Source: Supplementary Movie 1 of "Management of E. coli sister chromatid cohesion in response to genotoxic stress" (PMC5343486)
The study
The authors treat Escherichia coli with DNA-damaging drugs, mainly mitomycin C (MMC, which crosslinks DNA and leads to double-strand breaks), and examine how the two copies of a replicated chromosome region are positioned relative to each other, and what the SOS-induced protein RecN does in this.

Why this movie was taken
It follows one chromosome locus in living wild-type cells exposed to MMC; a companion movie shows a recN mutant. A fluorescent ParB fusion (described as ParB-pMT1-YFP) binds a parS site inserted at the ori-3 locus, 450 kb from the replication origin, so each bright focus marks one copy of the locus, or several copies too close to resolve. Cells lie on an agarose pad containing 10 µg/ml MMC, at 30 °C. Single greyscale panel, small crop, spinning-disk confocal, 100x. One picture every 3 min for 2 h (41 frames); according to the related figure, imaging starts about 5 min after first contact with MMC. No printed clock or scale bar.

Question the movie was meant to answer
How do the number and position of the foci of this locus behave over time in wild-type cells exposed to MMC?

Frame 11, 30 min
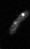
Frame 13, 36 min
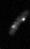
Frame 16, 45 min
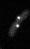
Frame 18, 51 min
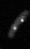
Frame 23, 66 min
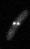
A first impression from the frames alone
Sister regression looks one-sided and seems to start by about 36 min, before the clear convergence at 51 min. Seen in frames, as rough by-eye positions: measured from the pole that hardly moves, one sister first goes outward, from about a third of the cell length at 0 min to about a fifth or less by 12 min. It then stays pole-proximal until 33 min. From 36 min it works inward with setbacks, at about 0.3-0.4 of the length until 54 min and about half by 63 min. Its partner's absolute distance from the same pole fluctuates but shows no clear trend from 0 to 63 min, apart from its possible visit at 48 min. The far pole grows away from the partner, so mid-cell partly comes to it. The notes date convergence to 51-63 min from spacing alone; this reading suggests one mobile sister released from its pole-side home about 41 min after MMC contact. Inference: damage may lie mainly on one chromosome copy, the two arms may be anchored differently (old versus new pole), or RecN and RecA may reel in one side. Symmetric nucleoid compaction would more simply predict inward movement of both copies. Chance drift of one tethered locus remains possible.

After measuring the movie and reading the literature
One sister copy moves more, one cell only
In one drug-treated bacterium, the DNA copy near one cell end leaves it about 40 minutes after drug contact and does about three quarters of the travelling towards its sister, but the sister also drifts inward, and in three other treated cells the two copies end up having travelled about equally.

First, what is missing: the claim needs many tracked cells, untreated cells, a damage marker and pole history. None is in these movies. The one replication test available came out mostly against it.

When E. coli meets mitomycin C, two separated copies of a chromosome locus come back together, helped by RecN. The first reader proposed that in this wild-type cell one copy leaves its pole-side home at about 36 min while its partner does not move.

The first part is seen. The upper copy goes from 0.30 of the cell length to 0.17 by 12 min, stays at 0.20 until 33 min, averages 0.35 at 36-54 min and reaches 0.51 at 63 min. Model fits place the change between 27 and 39 min. This copy supplies 69-77% of the inward travel, more than the 51-60% expected if both just went to mid-cell.

The second part is not. The partner looks still only from the slow pole and only after 15 min. From its own pole it moves from 6.0 to 13.9 px. At 48 min its place is empty and the other blob resolves into two lobes with about the flux of two foci, so it may have crossed and returned; this is inferred, as identity cannot be followed through contact.

Counting cells, sustained inequality is found in 1 of 4 wild-type cells. In 3 of 3 Movie 3 cells the shares at frames 6-9 are 0.50-0.62. One of these three is one-sided at first close approach (0.78-0.86) and then evens out, so first approaches led by one copy may not be rare; three cells cannot say. The single recN cell also brings its copies to 4.8 px at 24 min, then separates them.

The best reading is ordinary regression to mid-cell, with unequal starting points and random wander; starting points alone do not explain all of it. Two measurements oppose this reading: the excess share, and the upper copy's change from quiet (step SD 0.55 px) to as mobile as its partner (2.17 px). Equal-mobility simulations give p 0.01-0.055, weak for one cell chosen afterwards. Damage on one copy, different anchoring or RecN reeling in one side remain untested causes.

The source paper reports the regression, its onset between 12 and 47 min and its RecN dependence; its Type II kymograph shows unequal arms by eye. Wiktor and colleagues report symmetric travel after a defined cut and cite earlier reports of unequal travel. What is left as new is small: one cell in which each sister was measured separately under mitomycin C.

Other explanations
1. One sister, damaged or differently anchored, is drawn in while the other is passive: about 12%. For: excess share, mobility change at 36-39 min, 1 of 3 Movie 3 cells one-sided at first approach. Against: partner also moves in and may have crossed at 48 min; final shares even in 3 of 3 other cells. Needed tests not possible here: damage marker, pole history, many cells, untreated cells.
2. Chance drift alone: about 13%. For: one post-hoc cell, p 0.01-0.055; recN foci move inward by 4 px in 3 min and come within 4.8 px. Against: the approach here persists, in recN it reverses.
3. Reference artefact, growth assigned to one end: about 5% as the whole explanation. For: the partner's flatness exists only from the slow pole. Against: inequality stays at 0.69-0.77 in growth-corrected frames.
4. Nucleoid merging carries both copies in: compatible with the best explanation, untestable in this movie, which has no DNA label; in Movie 3 foci approach in merging nucleoids.

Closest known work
Nearest opened: PMC8443446 (Wiktor 2021, passages). After a Cas9 cut in E. coli both sister loci go to mid-cell symmetrically; it states that earlier work (its refs 10 and 11, Lesterlin 2014 and Badrinarayanan 2015) saw the cleaved sister move much further. Same: sister reunion, equal or unequal travel. Different: one defined cut, here random MMC damage with unknown cut copy.
PMC5343486 (source, opened): same process, timing and kymograph; sisters not measured separately.
PMC6028544 (Amarh 2018, passages): lacZ held near mid-cell during repair before segregation.
PMC12462666 (2025, passages): RecN- and RecA-dependent DNA compaction to mid-cell after ciprofloxacin and MMC; DNA mass, not loci.
Lesterlin 2014 and Badrinarayanan 2015: not opened, the ids tried failed; known only through Wiktor.
PMC10714372: seen in search only.
Left as new: a per-sister measurement under MMC in one cell.

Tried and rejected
My earlier statement that Movie 3 cells close 53-54% evenly was hand arithmetic; a check replaces it and shows the result depends on the window (left cell 0.78-0.86 at first approach). My earlier explanation that the longer way to go accounts for most of the inequality is weakened: from the 0-6 min baseline it predicts 0.51, observed 0.69. Fits after frame 22 discarded (one spot lands on noise); frame 17 excluded from the trend statistics. First recN tracker failed. Movie 3 cells that merge in segmentation were left out, and the bottom cell touches the crop edge. Corner object rejected as fiducial.

